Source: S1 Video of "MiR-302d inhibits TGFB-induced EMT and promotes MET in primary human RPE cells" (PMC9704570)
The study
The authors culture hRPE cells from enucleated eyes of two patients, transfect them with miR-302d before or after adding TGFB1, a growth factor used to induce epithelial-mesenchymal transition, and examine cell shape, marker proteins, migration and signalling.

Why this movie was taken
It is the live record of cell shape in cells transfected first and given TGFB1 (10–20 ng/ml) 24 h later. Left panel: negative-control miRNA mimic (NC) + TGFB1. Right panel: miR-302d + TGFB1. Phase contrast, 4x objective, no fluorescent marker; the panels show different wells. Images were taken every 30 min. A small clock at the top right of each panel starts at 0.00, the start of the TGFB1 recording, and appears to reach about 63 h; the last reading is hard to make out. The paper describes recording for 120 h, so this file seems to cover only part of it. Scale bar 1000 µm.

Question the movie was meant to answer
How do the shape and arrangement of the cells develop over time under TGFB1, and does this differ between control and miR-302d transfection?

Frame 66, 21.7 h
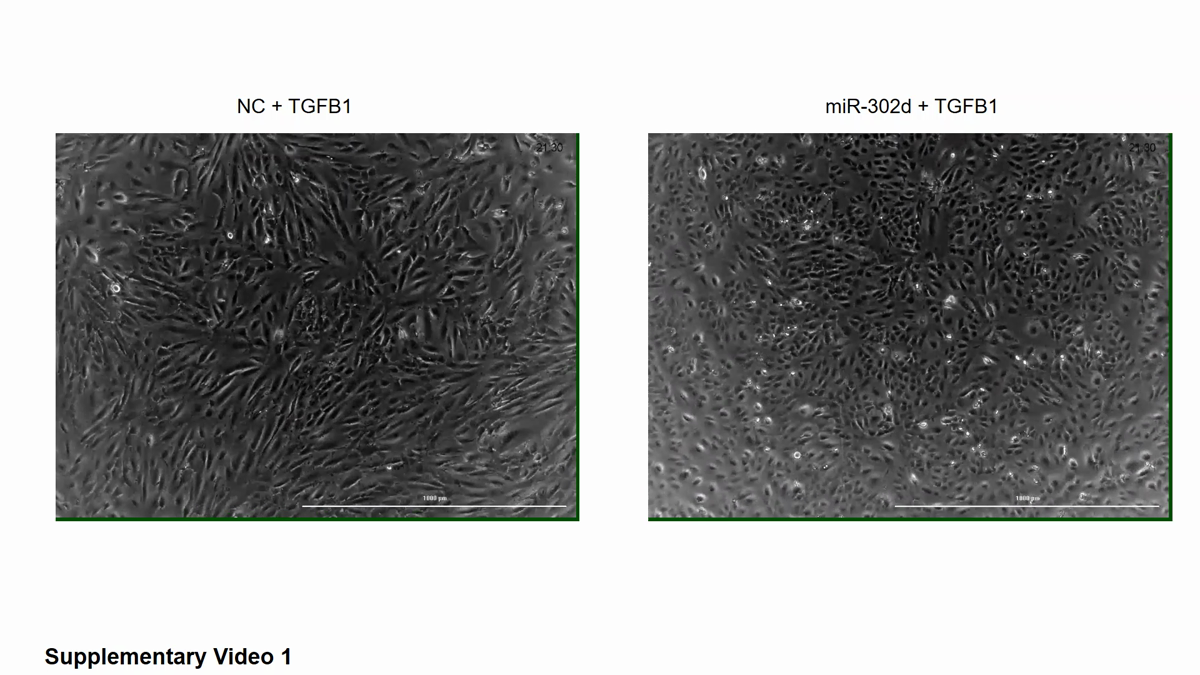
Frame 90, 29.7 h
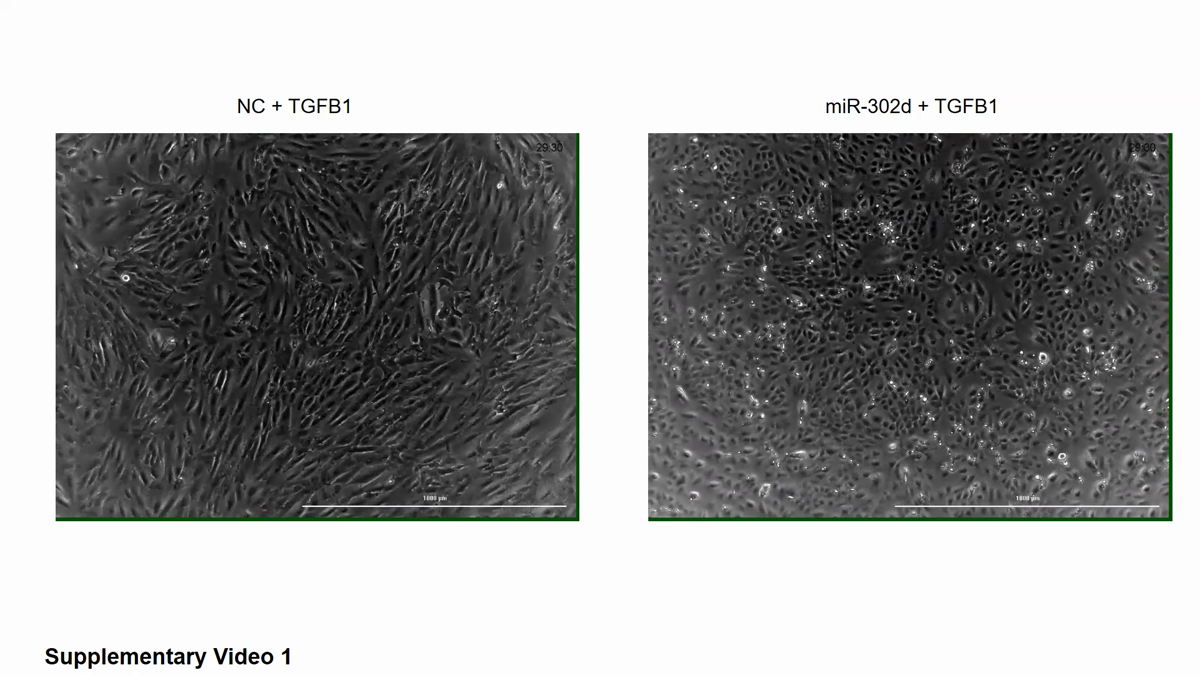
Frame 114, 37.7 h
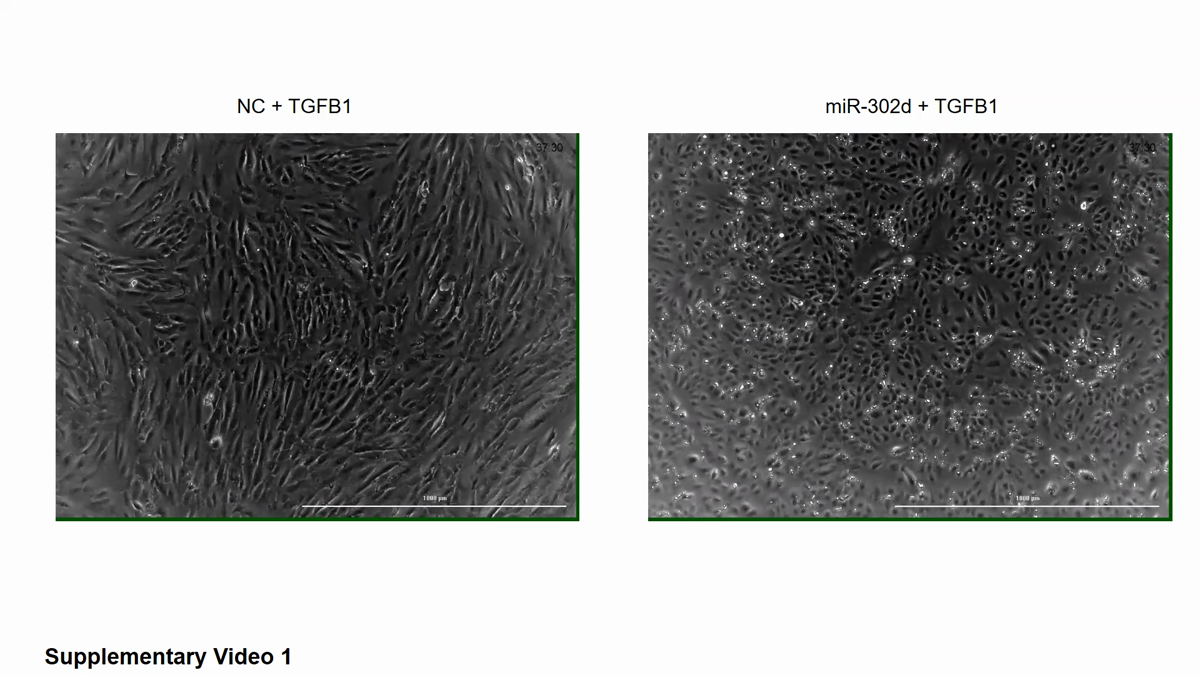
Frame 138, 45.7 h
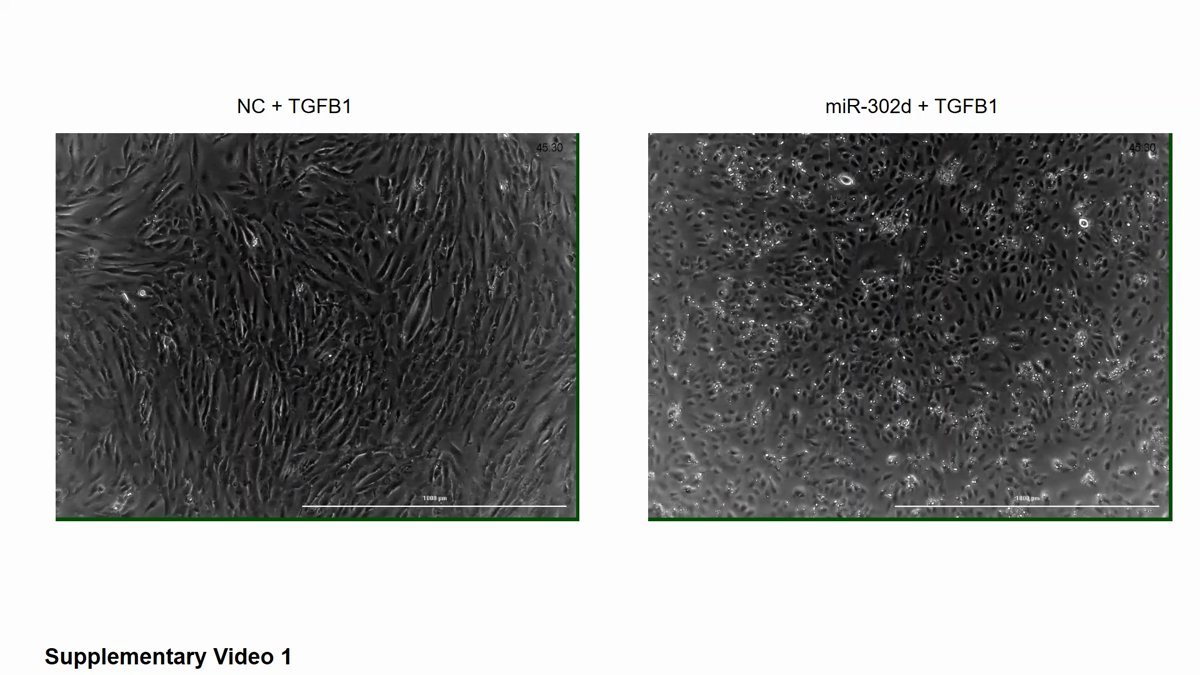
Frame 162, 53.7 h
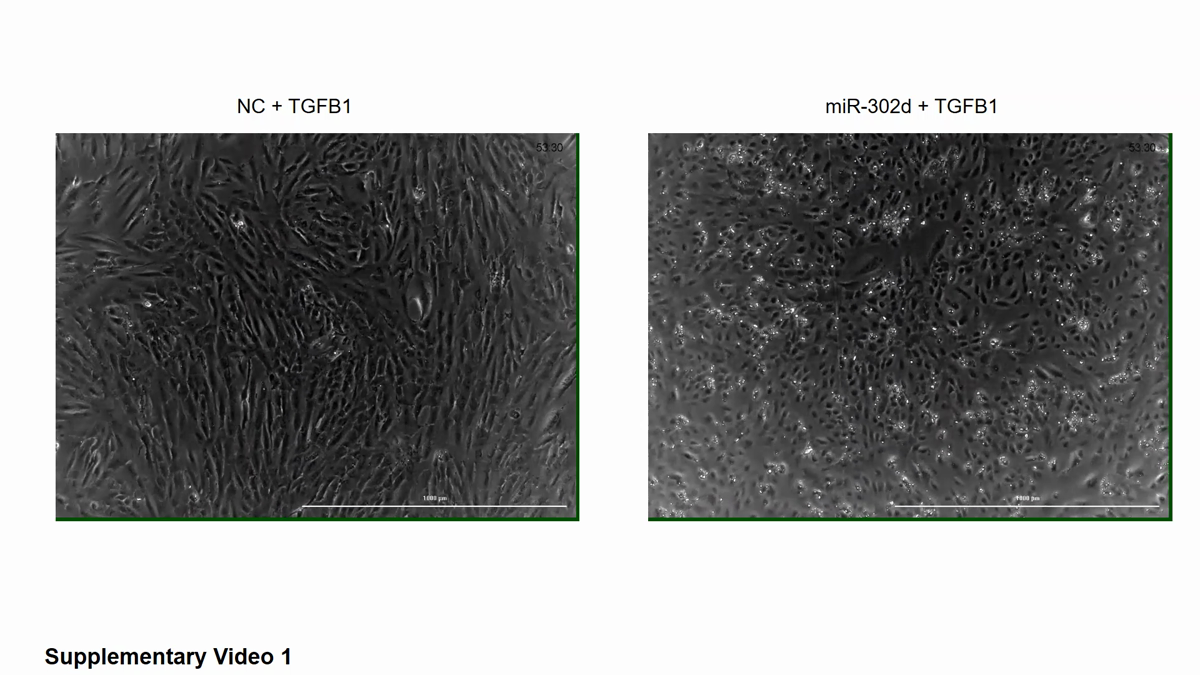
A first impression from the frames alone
Small bright bodies accumulate almost only in the miR-302d layer from about 18 h, although both wells receive TGFB1. Seen: from about 18 h, small irregular phase-bright bodies appear across the miR-302d layer, increase to about 40 h and persist to the end, while the control shows only a few isolated ones. Their irregular form and long persistence do not suit mitotic rounding. Inference: delayed cell death, blebbing, extrusion or vacuolation, beginning roughly 42 h after transfection. The background on cell shape and EMT does not predict this. It matters because selective loss of some cells could contribute to the 'compact' phenotype. Crowding or transfection toxicity are strong ordinary explanations.

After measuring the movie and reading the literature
Bright bodies build up under miR-302d
In one filmed well of eye cells given the microRNA miR-302d, small bright bodies build up from about 18 to 24 hours while the single control well changes little; they may be pieces of dying cells, but no death test was made and the paper's second movie shows no such build-up.

What is missing comes first. There is one well per arm, no death marker, no replicate, and no movie of miR-302d without TGFB1. The one test of cell loss I could run came out negative. So the build-up is shown; its nature and cause are not.

The build-up is real in this well. Counting only round bright points, corrected for illumination, the miR-302d well holds 2–7 up to 18 h, 25 at 21–24 h and 57–60 between 33 and 45 h, while the control stays at 6–23. New bodies lasting at least 2 h number 79 against 10. Focus and contrast do not explain this. 'Almost only' is too strong: with a looser threshold the end counts are 101 and 79, partly because edges of control cells are counted. Nor do the bodies simply persist: coarse ones peak at 24–30 h and decline, while fine granules peak near 50 h.

Are they pieces of dying cells? I think slightly more likely than not (55%). Some cells turn bubbly and then leave compact bodies, but in a random 24 events only about two show this clearly and about five more look ragged at first sight. Across 70 events, 9 had unusual brightness beforehand where 3–4 are expected, 35 had a second body close by, 11 may be old bodies that moved, and dark cell bodies were not lost more than at control sites. A protein gel at 3 days shows no obvious loss. Droplets or vacuoles in living cells remain a fair rival, especially for the late clusters. Uptake by neighbours is a guess from the cells' known taking up of beads.

Why in this well? The mimic control had the same reagent and dose, and crowding explains little once brightness is matched. But S2 shows no excess (15 v 15), though it differs in cell state, density and order of treatment, and Fig 2A at 120 h is much cleaner. A bad well is about as likely as an effect of miR-302d.

The paper does not report it in the text and figures examined. The nearest study found no change in apoptosis with miR-302d-3p in ARPE-19; miR-302 promotes death in stressed heart cells. What is left as new is a timed build-up in one well. A caspase-3/7 dye in replicate wells, with both mimics, with and without TGFB1, at matched density, would settle it.

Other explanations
1. Vacuoles, lipid droplets or granules in living cells, about 25%. For: cell-sized clusters late, no measured cell loss, most bodies without a visible dying cell. Against: some clearly come from bubbly cells.
2. Debris shed elsewhere and carried or settling onto the layer, including reagent particles, about 10%. For: 11 of 70 may be moved bodies; compact spots without a precursor. Against: control had the same reagent and dose and few bodies; rare before 18 h.
3. Well- or batch-specific toxicity as the cause, about 40% (a cause, not another identity). For: one well, none in S2; Fig 2A cleaner at 120 h. Against: nothing decisive.
4. Crowding as the cause, about 15%. For: more dark bodies in miR-302d from 9 h (758 v 692; 890 v 652 at 24 h); raw local excess 34.0 v 29.6 neighbours. Against: excess shrinks to 0.9±0.6 when matched for brightness; dense layer without TGFB1 has few bodies.
5. Contamination (medium without antibiotics at transfection), about 5%. For: doublets. Against: counts level off and fall.
6. Mitotic rounding, under 3%: bodies are too small and lasting.
7. Focus or exposure artefact: not supported.

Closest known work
PMC5906557 (passages read) is nearest: miR-302d-3p mimic in ARPE-19. Same miRNA and cell type; differs: cell line, end-point assays. It found no detectable change in apoptosis, more proliferation and less phagocytosis, which speaks against the death reading and the uptake reading.
PMC6722449 (passages read): miR-302/367 cluster represses TGF-beta signalling in breast cancer cells; cites the authors' earlier reports of apoptosis and MET. Differs: whole cluster, cancer cells.
PMC5405583 (passages read): miR-302 mimic lowers Mcl-1 and raises activated caspase-3/9 in H9c2 cells under hypoxia-reoxygenation. Differs: rat heart cells, added injury.
PMC4632720 (abstract only): miR-302b, Mcl-1 and drug sensitivity in liver cancer.
PMC9704570: source paper, opened; silent on death.
Left as new: only the timed build-up of bright bodies in one well of primary human RPE given miR-302d and TGFB1.

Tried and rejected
Non-isotropic detector failed its check by eye and was replaced. Bright-area measure was dominated by cell edges, and nearest-neighbour clustering showed no clear trend. Local-density link was mostly illumination. Whole-field fall in dark bodies (890 to 648) is confounded by debris and cell shape. Cell loss at event sites: none found. Precursor brightness: only 9 of 70 above control 95%. In the control well, 0 of 9 events passed that test. Narrowed after this check: my earlier statement that the bodies usually come from dying cells.

